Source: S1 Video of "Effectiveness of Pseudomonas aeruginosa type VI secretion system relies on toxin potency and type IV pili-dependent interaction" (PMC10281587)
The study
The authors build P. aeruginosa strains altered in the Gac/Rsm regulatory pathway and in individual toxin immunities, and study how the type VI secretion system (T6SS), a contractile machine that injects toxins into neighbouring cells, affects competition in mixed colonies.

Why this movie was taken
It is one of three movies of the H1-T6SS in different regulatory mutants; the others are ΔretS and ΔrsmAΔrsmN. Here the cells are ΔrsmA, lacking RsmA, a translational repressor of T6SS genes. Red is TssB1, a component of the H1-T6SS contractile sheath, fused to mScarlet-I at its native chromosomal locus. There is a single panel of bacteria growing between LB agar and cover glass, imaged after about 3.5–4.5 h at 37°C. 30 frames, 4 s apart, about 2 min in all. Field about 15.6 x 13 µm; scale bar 2 µm. No clock is printed.

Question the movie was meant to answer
How is the labelled sheath protein distributed in these cells, and does its distribution change over time?

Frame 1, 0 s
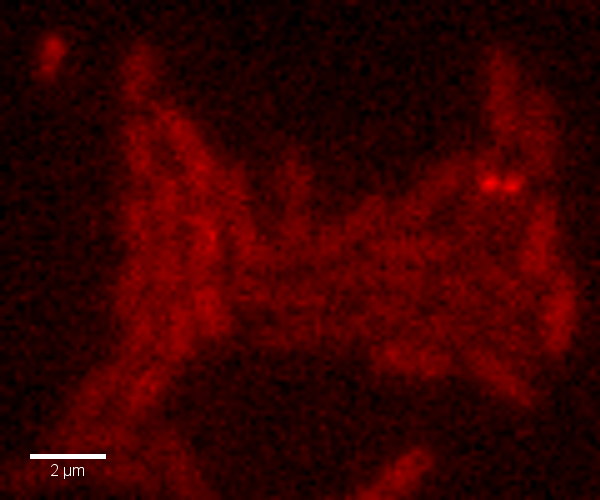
These are P. aeruginosa cells packed side by side in a small colony, and each can build the H1-T6SS, a contractile toxin injector. TssB1 pairs with TssC1 and polymerises from a membrane-anchored baseplate into a long sheath around an Hcp tube tipped with a spike. Contraction fires the tube into a neighbour, and in other work the ATPase ClpV then dismantles the spent sheath so its subunits can be reused. RsmA normally represses translation of T6SS genes, and Gac signalling relieves this through small RNAs that sequester RsmA. Deleting rsmA tests whether losing this one repressor is enough for sheath assembly, since its paralogue RsmN remains.

TssB1 is made across the colony but is mostly unassembled: a dim, even signal fills the rod-shaped cell bodies, as expected of soluble subunits in the cytoplasm. The exception is a pair of compact bright foci just under 0.6 µm apart, about one cell width, near the colony edge; they are probably sheaths or sheath remnants. Their closeness might reflect two neighbours answering each other's attacks, as P. aeruginosa is known to do, but the cell boundary is not resolved, so both could lie in one cell. One frame cannot tell whether they are extended, contracted or inert aggregates; turnover over the coming seconds should help.

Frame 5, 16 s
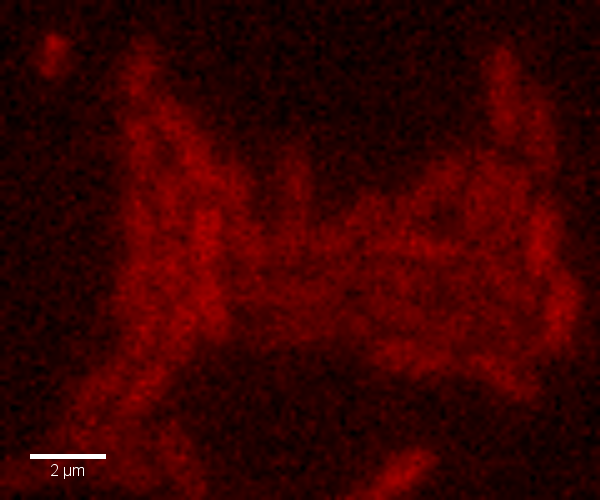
The two TssB1 assemblies break down within about 16 s, so they were labile sheath structures rather than the inert aggregates I left open. They do not go together. The focus on the colony-interior side has lost about half its brightness by 4 s, when the pair looks like one short bar brightest at its other end, and it is no longer distinct at 8 s. Its partner, nearer the outer flank, is still a compact bright focus at 8 s, shrinks to a small dim spot by 12 s and is gone by 16 s. This staggered loss suggests two separately dismantled structures, though not whether they belonged to one cell or two.

The probable process is ClpV unfolding already contracted sheaths and returning TssB1 to the cytoplasm, where so few subunits would barely raise the diffuse pool. In other work on P. aeruginosa, a sheath takes about 20 s to assemble and about 2 min to disappear (PMC6657622), so this may be only the tail of a longer disassembly. No contraction is seen, so firing would have preceded the movie. Bleaching is unlikely because the surrounding cytoplasmic signal holds steady; a sheath tilting out of focus remains possible.

No clear new focus appears elsewhere, so these ΔrsmA cells hold TssB1 but rarely assemble it over this interval.

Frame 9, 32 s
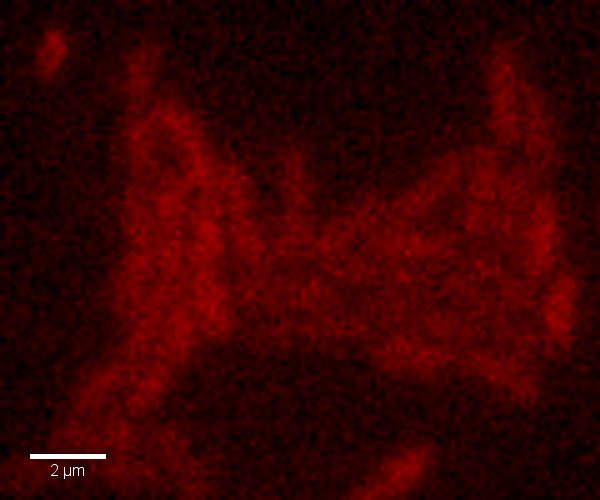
The cells keep TssB1 in its unassembled pool: from 16 to 32 s no focus or sheath-like line appears and persists from one frame to the next, and none re-forms where the earlier pair was dismantled. In other work on P. aeruginosa, a sheath forms in about 20 s and takes about 2 min to be dismantled (PMC6657622), so a bright one in the focal plane should have spanned many of these 4 s frames. A weak or out-of-plane sheath could still be lost in the noise.

Some cells at the colony margin stay brighter than the interior along most of their length. That points to cytoplasmic TssB1 rather than a sheath, and could reflect differences in expression or simply how each cell lies in the focal plane.

Subunits are therefore present but not visibly being used. RsmN may still be holding back production: in other work it binds transcripts for TssB1 and TssC1 as well as for baseplate and activating components, and losing RsmA alone only modestly relieves translation of the two H1-T6SS genes tested (PMC6061880). Too little sheath protein, too little of another component, or too few triggering signals could each limit assembly, and this movie cannot separate them.

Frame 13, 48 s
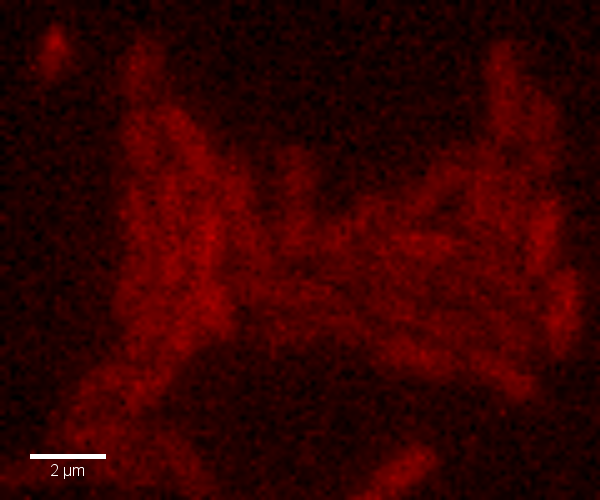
The cells still keep TssB1 in the unassembled pool: from 32 to 48 s no focus or line stands out from a cell body and persists. The colony has now gone about 30 s without a visible new sheath since the first pair was dismantled, so in this plane assembly in ΔrsmA is sporadic rather than a steady cycle of building and firing.

The same marginal cells stay brighter along their length from frame to frame, which fits a stable difference in TssB1 content or in how each cell lies, not sheath turnover. A cell apart from the colony also holds the protein. One end of it looks brighter at 48 s, but that is within the frame-to-frame flicker and cannot be called a sheath.

The cells therefore seem to hold TssB1 in reserve, whether or not they touch a neighbour. What keeps it unassembled remains open.

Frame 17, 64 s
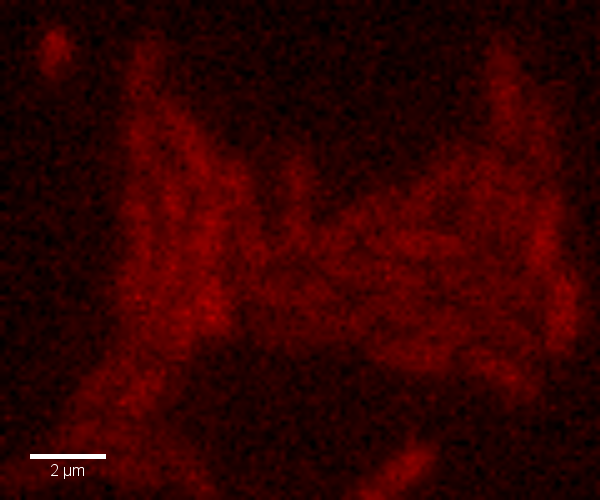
The cells still leave TssB1 unassembled: from 48 to 64 s no cell gains a compact focus or line like the pair seen at the start. The nearest candidate is a brighter patch at 64 s in the marginal cells beside the colony's concave edge. However, this region has been slightly brighter than its neighbours since the movie began, and the patch is broad and soft-edged. It more likely reflects cytoplasmic TssB1 plus noise, or overlapping cells, than a new sheath. Only persistence or sharpening in later frames would change that reading.

The separate cell also shows no clear assembly; its uneven brightness shifts between frames without resolving into a sheath.

The colony has now gone about 48 s without a visible new sheath. Losing RsmA alone therefore leaves these cells with a readily detected diffuse pool of TssB1 but little visible assembly in this plane. A comparison with the other mutants would be needed to tell whether RsmN is the remaining brake.

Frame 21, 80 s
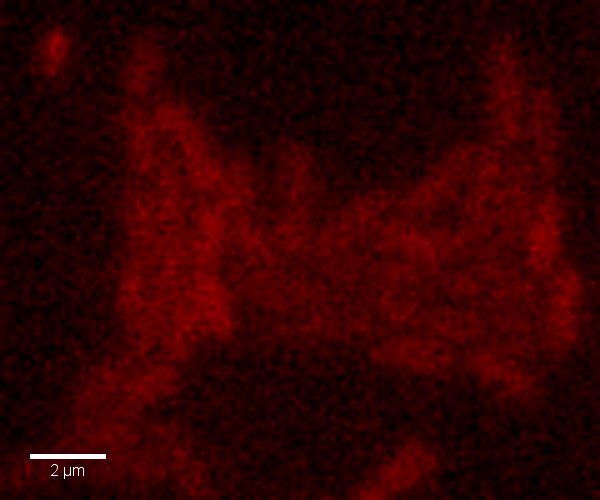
The cells still hold TssB1 unassembled: from 64 to 80 s none forms a sheath that stands out from its cytoplasm. The candidate patch beside the colony's concave edge helps settle its own reading. It stays in place through 80 s but remains broad and soft-edged, neither sharpening into a focus or line nor fading away as the first pair did within 16 s. A locally thicker or overlapping layer of TssB1-filled cells is therefore more likely than a sheath. Brief bright specks there last only one frame, so they are probably noise.

The small, isolated body near the colony, about 0.8 by 0.55 µm, also persists, dimming only as fast as the rest of the colony. It could be a cell tilted out of the imaging plane. A long-lived contracted sheath or an aggregate is not excluded, but without turnover it gives no evidence of firing.

Visible assembly has now been absent for over a minute. In other work a P. aeruginosa sheath lasts about 140 s from assembly to loss (PMC6657622), so this is less than one lifetime. The stronger evidence is the breadth of the silence: if many of these cells were cycling, several long-lived sheaths should be in view at any moment. These ΔrsmA cells therefore probably assemble sheaths only rarely.

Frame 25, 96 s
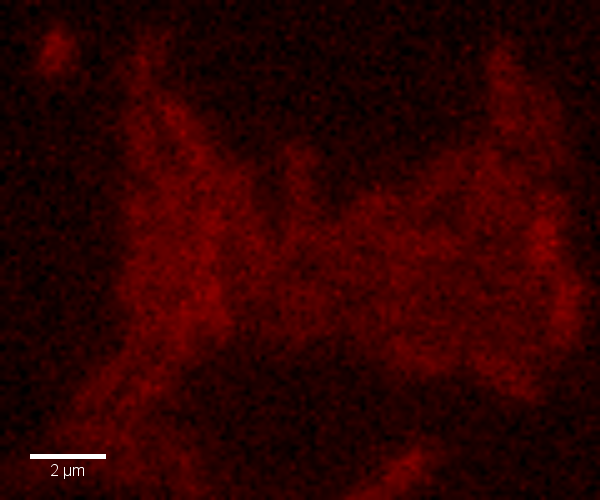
The cells still keep TssB1 unassembled: from 80 to 96 s no focus or line emerges and persists, so the colony has gone about 80 s without a visible new sheath. The patch beside the concave edge stays broad and keeps the same brightness relative to the rest of the colony. By 96 s the diffuse signal has fallen by about a quarter since the start, gradually and in all cells alike. Steady bleaching is therefore the likely cause, although slow focus drift could contribute; neither loss of TssB1 nor dismantling of a sheath is needed to explain it. The first pair behaved differently, disappearing while the cytoplasm around it held steady.

The brighter marginal cells and the separate cell dim in step with the colony but keep their signal spread along the cell body, again as expected of soluble subunits.

The early pair shows that at least one of these cells could assemble TssB1, so the fusion can form structures and the later quiet is not simply a failure of the label. Probably few cells have a complete, triggered apparatus at any one time, though one plane of one small colony cannot give a reliable firing rate.

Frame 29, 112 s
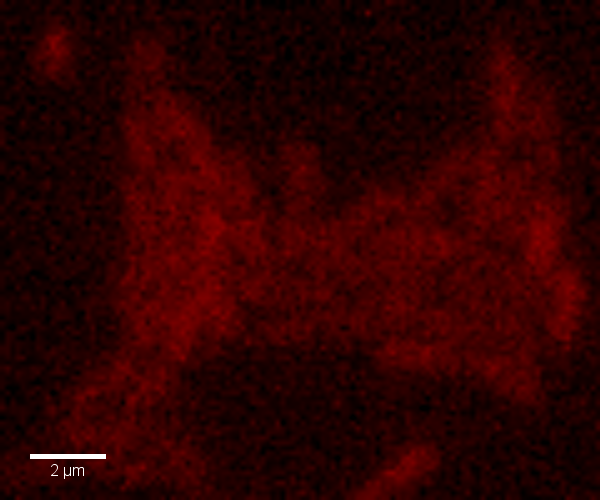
The cells still hold TssB1 mainly as soluble protein, with one ambiguous exception. At 108 s a thin, line-like brightening about 1.5 to 2 µm long appears among the densely packed cells, just inside the patch beside the concave edge. An extended sheath could look like this: sheaths often span the whole cytoplasm (PMC11881912), and in the companion ΔretS movie they reach about 1.5 µm along the cell, so length does not rule it out. Duration and position argue against it. The line stands only slightly above the noise and lasts one frame, whereas P. aeruginosa sheaths usually persist for many seconds. It also follows a ridge that has been faintly brighter since the start of the movie, and by 112 s it has blurred into a broad patch with no compact focus of the kind a contracted sheath would leave. Overlapping cells plus noise or a slight focus shift therefore explain it better than assembly and firing, although a brief sheath cannot be excluded at 4 s sampling.

Elsewhere, the marginal and separate cells keep their diffuse signal. The early pair thus remains the only convincing assembly, consistent with ΔrsmA cells making TssB1 but seldom using it.

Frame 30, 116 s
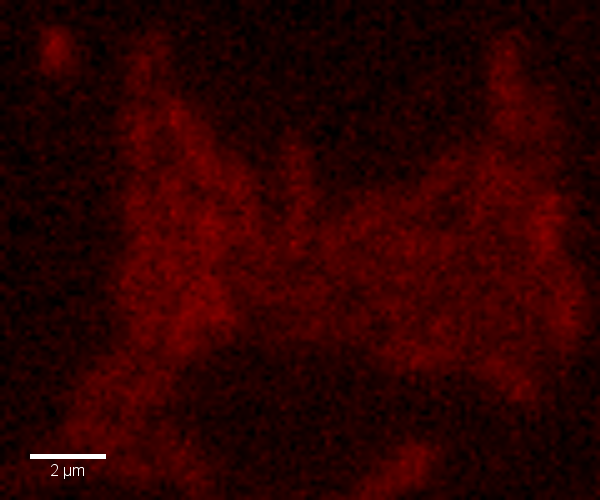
The cells end the movie with TssB1 still in the unassembled pool: between 112 and 116 s no focus or line stands out from the cytoplasm. Where the line-like brightening appeared at 108 s, the cells keep only a broad, soft patch, with no compact remnant of a contracted sheath, which further favours overlapping cells over a firing event. The small isolated body keeps its size and its brightness relative to the colony.

Over about 2 min, TssB1 is therefore diffuse in nearly all cells. The only convincing change in its distribution is the loss of the early pair, followed by about 100 s without a clear new sheath, while the diffuse signal fades by a little over a quarter, probably from bleaching. Losing RsmA leaves soluble TssB1 present but rarely assembled in this plane. The companion ΔretS and ΔrsmAΔrsmN movies, taken the same way, repeatedly show new sheaths and foci, often several at once. That fits RsmN still restraining the H1-T6SS here, as other work also indicates (PMC6061880), though one field per strain cannot show which component or trigger is limiting.

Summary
The H1-T6SS is a contractile toxin injector. TssB1, with TssC1, polymerises into a sheath that contracts to fire an Hcp tube into a neighbour. In other work, ClpV then dismantles the spent sheath and recycles its subunits; in P. aeruginosa, assembly takes about 20 s and disassembly about 2 min (PMC6657622). RsmA represses translation of T6SS genes, so these ΔrsmA cells lack one brake, though RsmN remains.

Throughout the movie the cells hold TssB1 as a dim pool filling their bodies. At 0 s, two compact assemblies lie just under 0.6 µm apart near the colony edge. One loses about half its brightness by 4 s and is no longer distinct at 8 s; the other is still a bright focus at 8 s and is gone by 16 s. They were probably contracted sheaths being dismantled, although no contraction was seen and loss of focus is possible. From 16 to 116 s no convincing sheath appears. A line-like brightening at 108 s lasts one frame, follows a ridge present since the start, and is better explained by overlapping cells and noise. The diffuse signal fades steadily in all cells, by a little over a quarter in total, probably from bleaching.

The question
The movie answers the question partly. TssB1 is distributed diffusely through nearly all cells, as at 32, 64, 96 and 116 s. The only convincing change in distribution is the loss of the two foci present at 0 s, complete by 16 s. The cells therefore contain the sheath protein and can occasionally assemble it, but visible assembly is rare. By contrast, the companion ΔretS and ΔrsmAΔrsmN movies repeatedly show new foci and sheaths, often several at once.

The movie does not show a full cycle of extension, contraction and disassembly, and at about 2 min it is shorter than one average sheath lifetime. One plane of one small, noisy colony sampled every 4 s cannot give a firing rate or exclude faint or brief sheaths. Nor can it show why assembly is rare. The companion movies point to RsmN as a remaining brake, but they are single fields too.

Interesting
1. The only two clear assemblies sit about one cell width apart and disappear within seconds of each other. Neighbours might have exchanged attacks, or one cell might have held both. Confidence is low, from a single event. A membrane marker, faster imaging and many colonies would test whether paired sheaths face each other across a cell boundary more often than chance.

2. Some marginal cells keep a stronger diffuse TssB1 signal than much of the interior throughout, even as all cells fade. Expression could differ with position, or these cells may simply lie better in focus. The persistence is clear; its cause is not. A constitutive second fluorophore and z-stacks would allow TssB1 to be normalised per cell.

3. The cells keep a TssB1 pool largely unused. In other work RsmN binds transcripts for TssB1, TssC1, TssA1, PpkA and Fha1, and deleting both rsmA and rsmN relieves translation of tssA1 and fhA1 far more than deleting either alone (PMC6061880). The shortage could therefore lie in the sheath itself, in another component or in activation, and triggers may also be scarce. Quantifying sheath, baseplate, membrane-complex and Hcp proteins in ΔrsmA and ΔrsmAΔrsmN, and adding T6SS-attacking neighbours, could separate these.

